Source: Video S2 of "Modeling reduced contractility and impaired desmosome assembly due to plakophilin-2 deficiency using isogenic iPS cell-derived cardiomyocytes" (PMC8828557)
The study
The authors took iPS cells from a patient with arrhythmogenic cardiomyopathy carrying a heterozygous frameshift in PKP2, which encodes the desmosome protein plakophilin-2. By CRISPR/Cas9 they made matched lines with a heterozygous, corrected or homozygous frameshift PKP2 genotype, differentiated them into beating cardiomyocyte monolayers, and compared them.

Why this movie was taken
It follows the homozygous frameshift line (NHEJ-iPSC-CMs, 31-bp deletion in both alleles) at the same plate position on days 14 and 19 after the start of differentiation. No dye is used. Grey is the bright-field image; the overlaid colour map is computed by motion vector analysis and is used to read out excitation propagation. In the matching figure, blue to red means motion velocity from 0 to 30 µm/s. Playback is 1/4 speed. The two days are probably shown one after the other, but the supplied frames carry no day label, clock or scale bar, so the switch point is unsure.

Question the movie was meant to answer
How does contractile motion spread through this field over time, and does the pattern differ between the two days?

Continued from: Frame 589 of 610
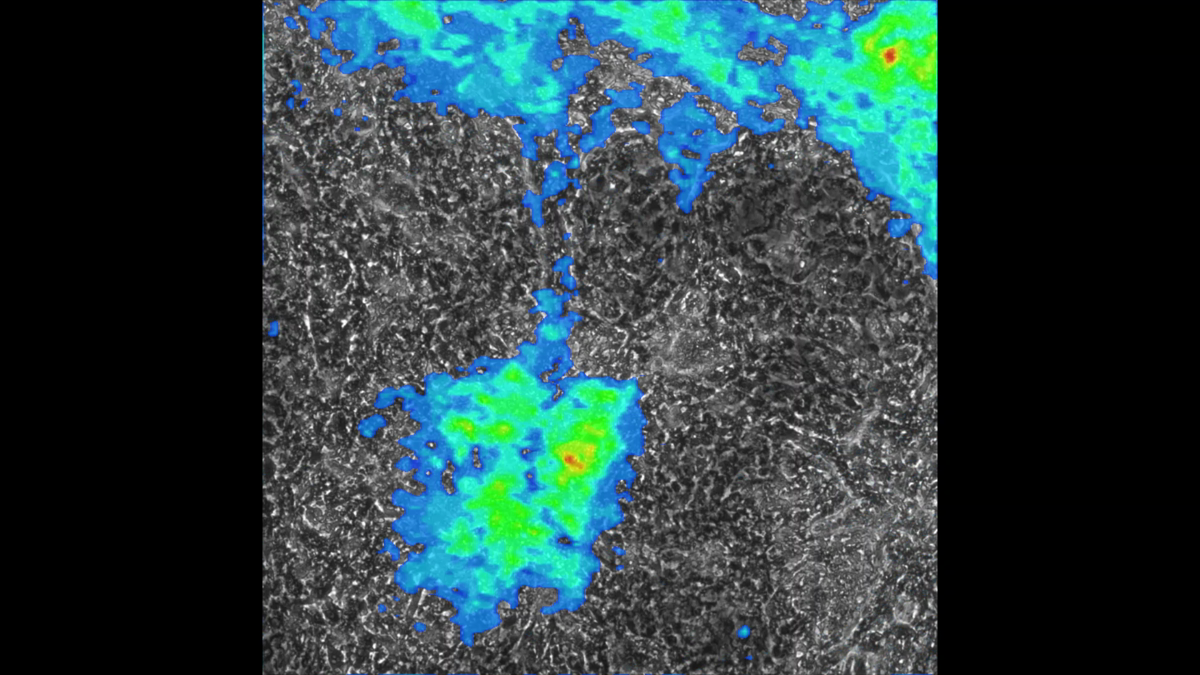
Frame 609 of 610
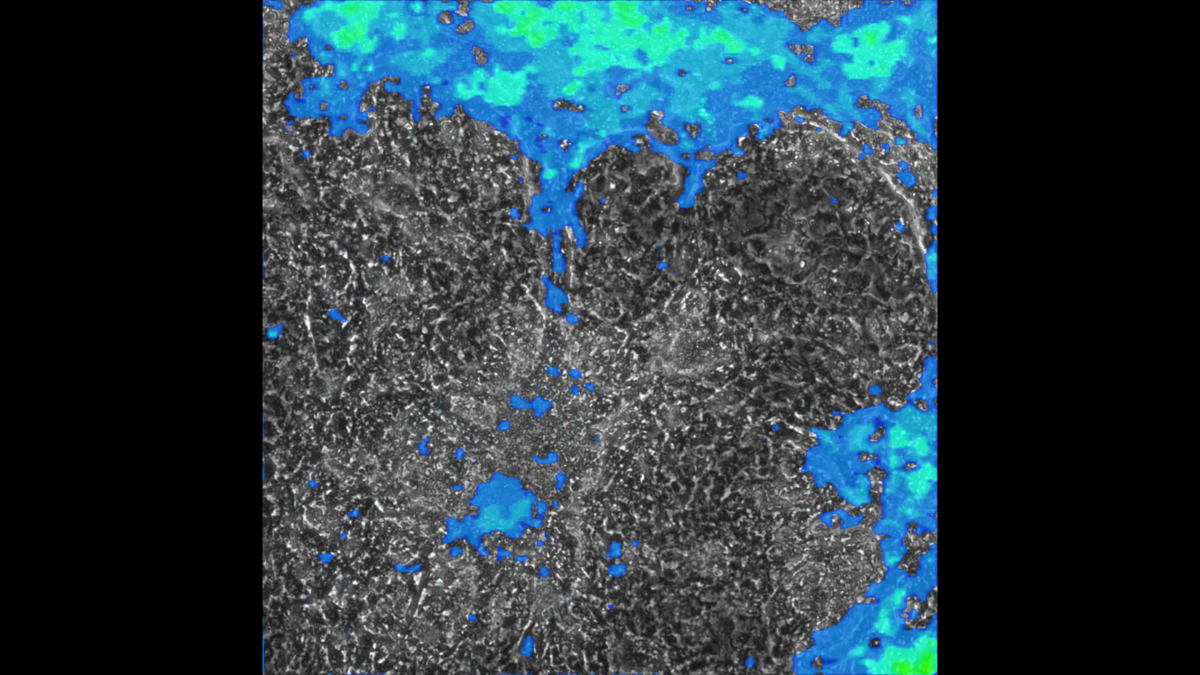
The mutant network completes the conducted beat. Contraction in the central patch spreads into the patch below, then slows to a small remnant as the myocytes near full shortening. A spot inside the patch falls still while its surroundings move, probably where opposing pulls cancel. The record ends before the patch visibly relaxes.

The outer-flank cord starts just after the patch and outpaces the tissue between them. It has moved on each conducted day 19 beat and on neither recorded miss, so it depends on the patch. On day 14 it skipped alternate beats while the patch moved unchanged, so excitation explains it better than pull. The lateral margin again fires late, starting at the field's border and fastest at its lower corner, while the band's second phase appears along much of its length, too early for another beat.

Across the movie, the source kept nearly the same pace, but 2:1 following spread: on day 14 only the cord followed alternate beats, and by day 19 the whole central patch did, with a twitch about twice as long. Failure at the strand or late recovery of the patch both fit; without calcium or voltage signals and the corrected line, the link to plakophilin-2 remains unproven.

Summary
In this plakophilin-2 mutant sheet, action potentials probably pass between myocytes through gap junctions and trigger the twitches that appear as motion. Each beat enters along the edge band. One arm runs down a narrow strand into the central patch and then the lower patch. The lateral margin fires by another route, round the corner or outside the field.

On day 14 (frames 1 to 300), the source fires about every 60 frames and the patches follow each beat completed within the record, often near 30 µm/s (frames 117, 181, 241). A mostly slower second phase, about 20 frames later in the central patch, returns the tissue to rest and fits relaxation. A thin cord in the outer flank already follows only every second beat (around frames 85 and 207).

On day 19 (frame 301 to the end), the band fires about every 63 frames, but the central patch contracts only on alternate beats, around frames 339, 467 and 591, with misses between. Its twitch is also about twice as long, with relaxation 40 to 42 frames after contraction. The lateral margin fires even when the patch misses. Failure in or just beyond the strand, or late recovery of the patch, fits best. Apart from the cord, the large flanks never visibly join the beat.

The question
The movie answers this partly. On day 14 motion spreads in a fixed order: edge band, strand, central patch, lower patch, with the lateral margin last. The pattern clearly differs between days: day 14 shows one patch contraction per band beat (frames 57, 117, 181, 241), whereas day 19 shows one on every second beat (misses between frames 393 and 450 and again by 557). Patch motion is also slower and more limited. General slowing is not evident: on conducted day 19 beats the patch starts about 8 frames after the middle of the band, against about 16 on day 14, with a 4-frame step. The margin's delay behind the band shortens and varies on day 19, from about 12 to over 20 frames, and its first beat there starts with the patch.

Motion cannot separate failed excitation from failed contraction. One field without the corrected line cannot tie the change to plakophilin-2 rather than ageing or remodelling.

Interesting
1. The patch drops alternate beats on day 19. One reading is low strand current at the narrow-to-wide opening, where the day 14 front already lingered (frames 113, 173); such geometry gives 2:1 block in other human iPS cell-derived cardiomyocytes when paced fast (PMC6610482). Another is that its doubled twitch, over only as the next front arrives (frames 393, 517), leaves it refractory; the long twitch could also result from the longer interval. I am sure of the alternating contraction, unsure of the cause. Voltage and calcium imaging while pacing the band at different rates, in all three genotypes, would test it.

2. 2:1 following appears first in a thin outer-flank cord on day 14, while its neighbouring patch beats every time. The cord shifts, holds and returns about 20 frames later, so it probably holds its own myocytes, weakly coupled to the patch. On day 19 it moves only on the patch's conducted beats. Confidence is fairly high for the alternation and moderate for active contraction. Calcium imaging and connexin-43 staining there would tell.

3. The rest of the large flanks stays unrecruited on both days beyond graded, drag-like motion. They could be non-myocytes or uncoupled myocytes. I am confident they do not visibly beat, but not of their identity. Troponin, vimentin and connexin-43 staining of this field, plus local pacing, would tell.

